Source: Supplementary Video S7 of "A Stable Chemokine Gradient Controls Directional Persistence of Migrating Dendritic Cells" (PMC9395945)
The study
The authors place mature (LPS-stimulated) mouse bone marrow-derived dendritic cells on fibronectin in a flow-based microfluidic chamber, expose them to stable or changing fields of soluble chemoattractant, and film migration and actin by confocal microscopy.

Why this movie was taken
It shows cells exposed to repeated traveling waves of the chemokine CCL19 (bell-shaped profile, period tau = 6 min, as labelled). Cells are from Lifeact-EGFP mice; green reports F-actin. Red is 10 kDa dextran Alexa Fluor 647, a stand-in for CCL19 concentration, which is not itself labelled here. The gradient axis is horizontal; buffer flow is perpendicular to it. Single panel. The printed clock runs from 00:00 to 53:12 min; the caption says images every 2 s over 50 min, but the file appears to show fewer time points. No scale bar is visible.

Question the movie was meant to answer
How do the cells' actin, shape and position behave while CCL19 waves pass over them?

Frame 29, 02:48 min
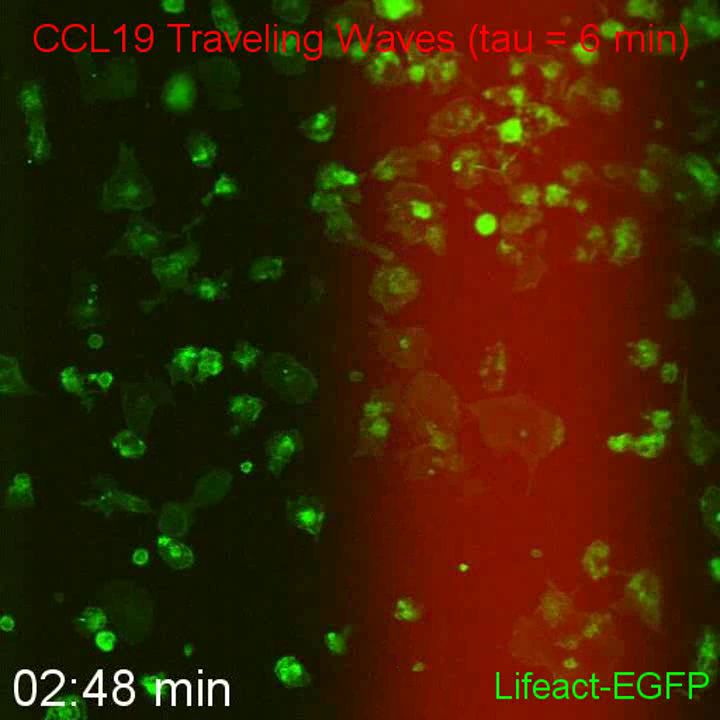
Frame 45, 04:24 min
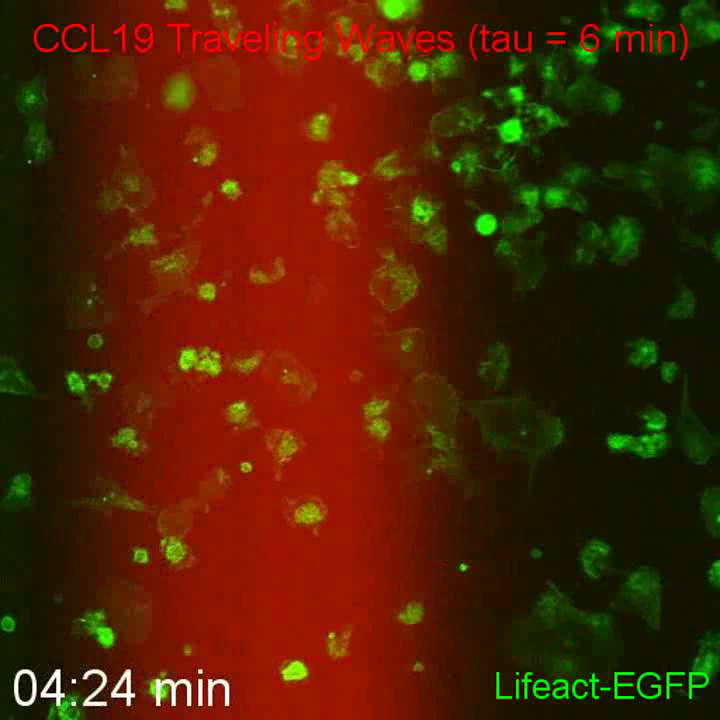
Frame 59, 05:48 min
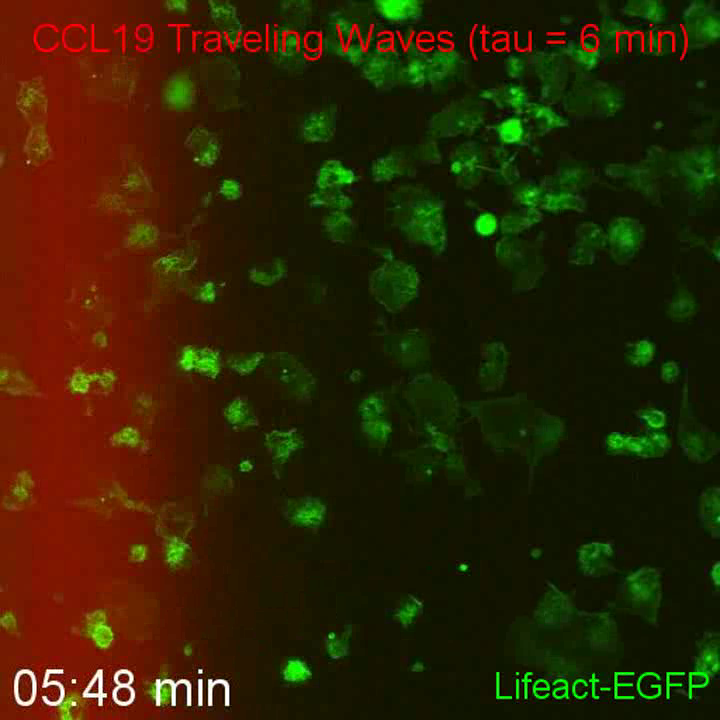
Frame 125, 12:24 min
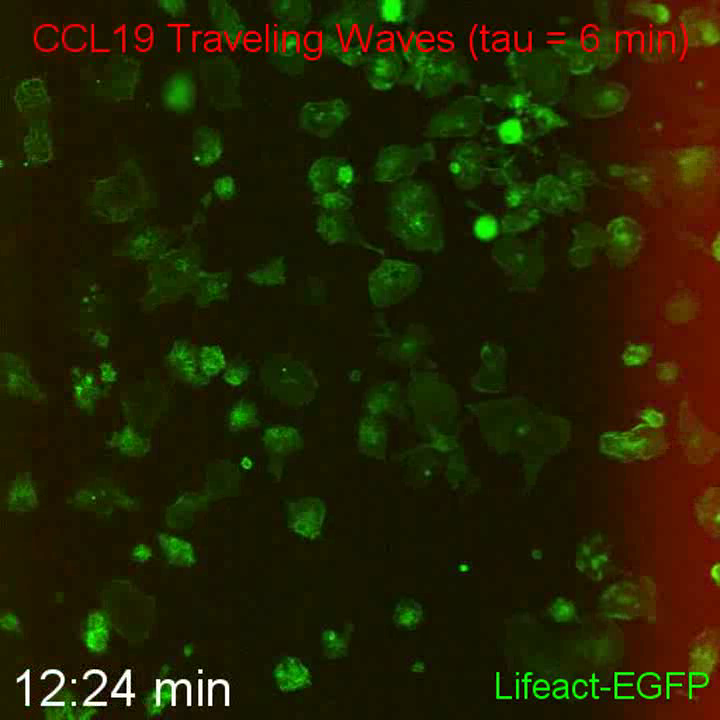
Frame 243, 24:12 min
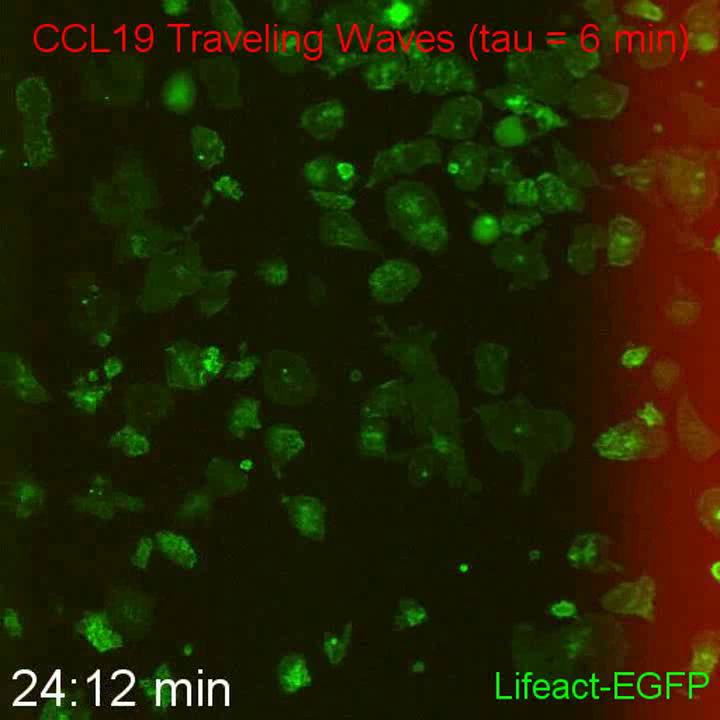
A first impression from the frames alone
The central actin response appears to grow over successive pulses (priming, not desensitization). Frames: in the first two pulses both thin cells are nearly smooth apart from a small persistent spot in the broad one (03:00, 04:24, 09:06). A faint patch is visible at 19:42 to 21:12, a clearer one at 25:48 and 38:00, and the largest at 44:00 and 50:06 to 51:36. The earlier count also rose, from 19 of 78 cells in pulse one to 35 of 78 in pulse eight. Known: CCL19 usually desensitizes and internalizes CCR7, so an undiminished response is notable and a growing one more so. Inference: receptor recycling, accumulated Cdc42/Rac effectors or progressive adhesion could prime the centre. Flattening that brings the pool into focus is the main alternative.

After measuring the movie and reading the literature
Central actin flashes grow in only some cells
In two flat dendritic cells a patch of actin near the middle appears with each chemokine wave and becomes stronger over successive waves, but only about 6 of 50 measured cells show such a rising trend, so general priming is not shown and its cause is untested.

The test that would establish priming, a wave series with a delayed first wave, does not exist in this material, and the population measurements mostly speak against general growth.

Dendritic cells usually answer CCL19 by pushing out a leading edge. The first reader saw something else in two thin cells: a central actin patch that seemed to grow from wave to wave, read as priming.

The two cells are described nearly correctly. In the broad cell the patch appears just after each local CCL19 peak and shrinks back before the next. Its excess signal climbs from about 1,350-1,730 in pulses 2-4 to 10,381 in pulse 9, while median brightness and the level between waves change little. The neighbour grows over pulses 2-5 and then plateaus. Dextran near the broad cell is steady from pulse 4, there is no red-to-green bleed, and sharpness is stable. Over the whole field, timing follows local arrival better than the clock.

The generalisation fails. In 77 regions wave-locked amplitude does not grow (p=0.48). With an interior-patch measure, 6 of 50 cells rise and none fall, against about 2.4 expected by chance; 29 of 50 are stronger late than early (uncorrected p=0.04). The peak does not rise: it falls slightly, and the baseline falls more. In thin cells the same measure gives p=0.26, and p=0.37 without the two named cells. A cruder measure did favour growth in thin cells (17 of 24, p=0.013). Responders number 20-29 of 50 per pulse, mostly gained by pulse 3, against 3-13 in an anti-phase control. Some cells have patches from pulses 1-2, one fades late, and one changes from rim to centre.

So the response persists over nine waves, and a minority of cells strengthen at different times. The cause is untested. Flattening fits poorly for the broad cell, whose area is flat or falling while the patch grows, but without z-stacks it is not excluded. An edge-to-centre handover is plausible because front and central actin are negatively coupled in dendritic cells (PMC12307229), yet the broad cell lost its lamella well before its patch grew, and a coarse population test was flat. Two Video 4 cells that met CCL19 at about 48 min responded only at the rim; that is two cells and a sustained step.

The paper describes peripheral actin and edge kymographs for this condition, including Fig 6E and Supp Fig 2E, with no central pool or pulse history in what I checked. CCR7 recycling is established and could sustain repeated responses, but was not measured here.

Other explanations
1. True priming by earlier CCL19 pulses (CCR7 recycling, Cdc42/Rac effectors): for, near-monotonic growth in the broad cell at steady dose, and two Video 4 cells with a rim-only late response; against, 29/50 late>early, 6/50 rising, several cells fully responsive at pulses 1-2, one fading. Untested by a delayed first wave. About 10%.
2. Settling, flattening, focus on a ventral pool, or time on fibronectin: for, OFF area rises in 51/61 ROIs, mainly early, and OFF focus falls; against, broad-cell area (4824, 4824, 5257, 5312, 5460, 5372, 5289, 5263, 5062) is flat or falling while its patch grows, and area gain does not predict focus gain (rho=-0.06, p=0.68, n=49). No z-stack, so not excluded. About 20% for the named cells.
3. Selection of growing cells from a heterogeneous field: explains the generalisation (p=0.37 without them), not the traces themselves.
4. Dose drift, colour bleed, bleaching, or pump-locked focus/shear: about 5%. Total flow changes each cycle, but coherence is better with local arrival; dose and bleed are flat.
5. Cell crawling or neighbours entering ROIs: explains some rising ROIs (cell 27 enters the field), not the two stationary named cells.

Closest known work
Nearest: PMC12307229 (Nat Immunol 2025; passages opened): central F-actin pool in Lifeact-EGFP DCs, needing DOCK8/Cdc42 and negatively correlated with front actin. Same: cell type, central pool, edge-centre coupling. Differs: compression-triggered, confined migrating cells, no chemokine pulses. Whether the patches here are that pool is untested. Left as new: wave-locked reversible central patches in unconfined DCs, rising over pulses in a minority.
PMC8914285 (review; passages opened): CCL19 desensitizes and internalizes CCR7, but the receptor recycles and endomembrane CCR7-Vav1-Rac1 complexes promote actin. A possible mechanism, no pulses.
PMC4272253 (abstract only): Dictyostelium in travelling waves, rectified sensing; no growing central actin.
PMC3998073 (abstract only): SDF-1a triggers DC podosome initiation; another possible identity for the patches.
PMC9395945 (source, opened): same movie, edge dynamics only.

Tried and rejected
Whole-field ON-OFF maps: summed positive change flat (2.65 to 2.63, 2.91 in pulse 9), positive foci 88 to 98 but negative foci 84 to 91 as well. Radius-of-gyration compaction: no effect, p=0.99. p97/mean: p=0.14. Centre/edge ratio: no trend but insensitive; its ON and OFF centre/edge ratios both fell (p=0.028, 0.012). Interior DoG metric cannot see the broad cell's patch because of its persistent spot, so a check's box is used there. The thin-cell p=0.013 is not relied on: it did not survive the interior metric and several uncorrected tests were run; the p=0.04 in a check carries the same caution. Fixed ROIs can include neighbours. The last montage failed, so cells 45, 44, 41, 16 were not inspected that way. Literature searches found no direct match.

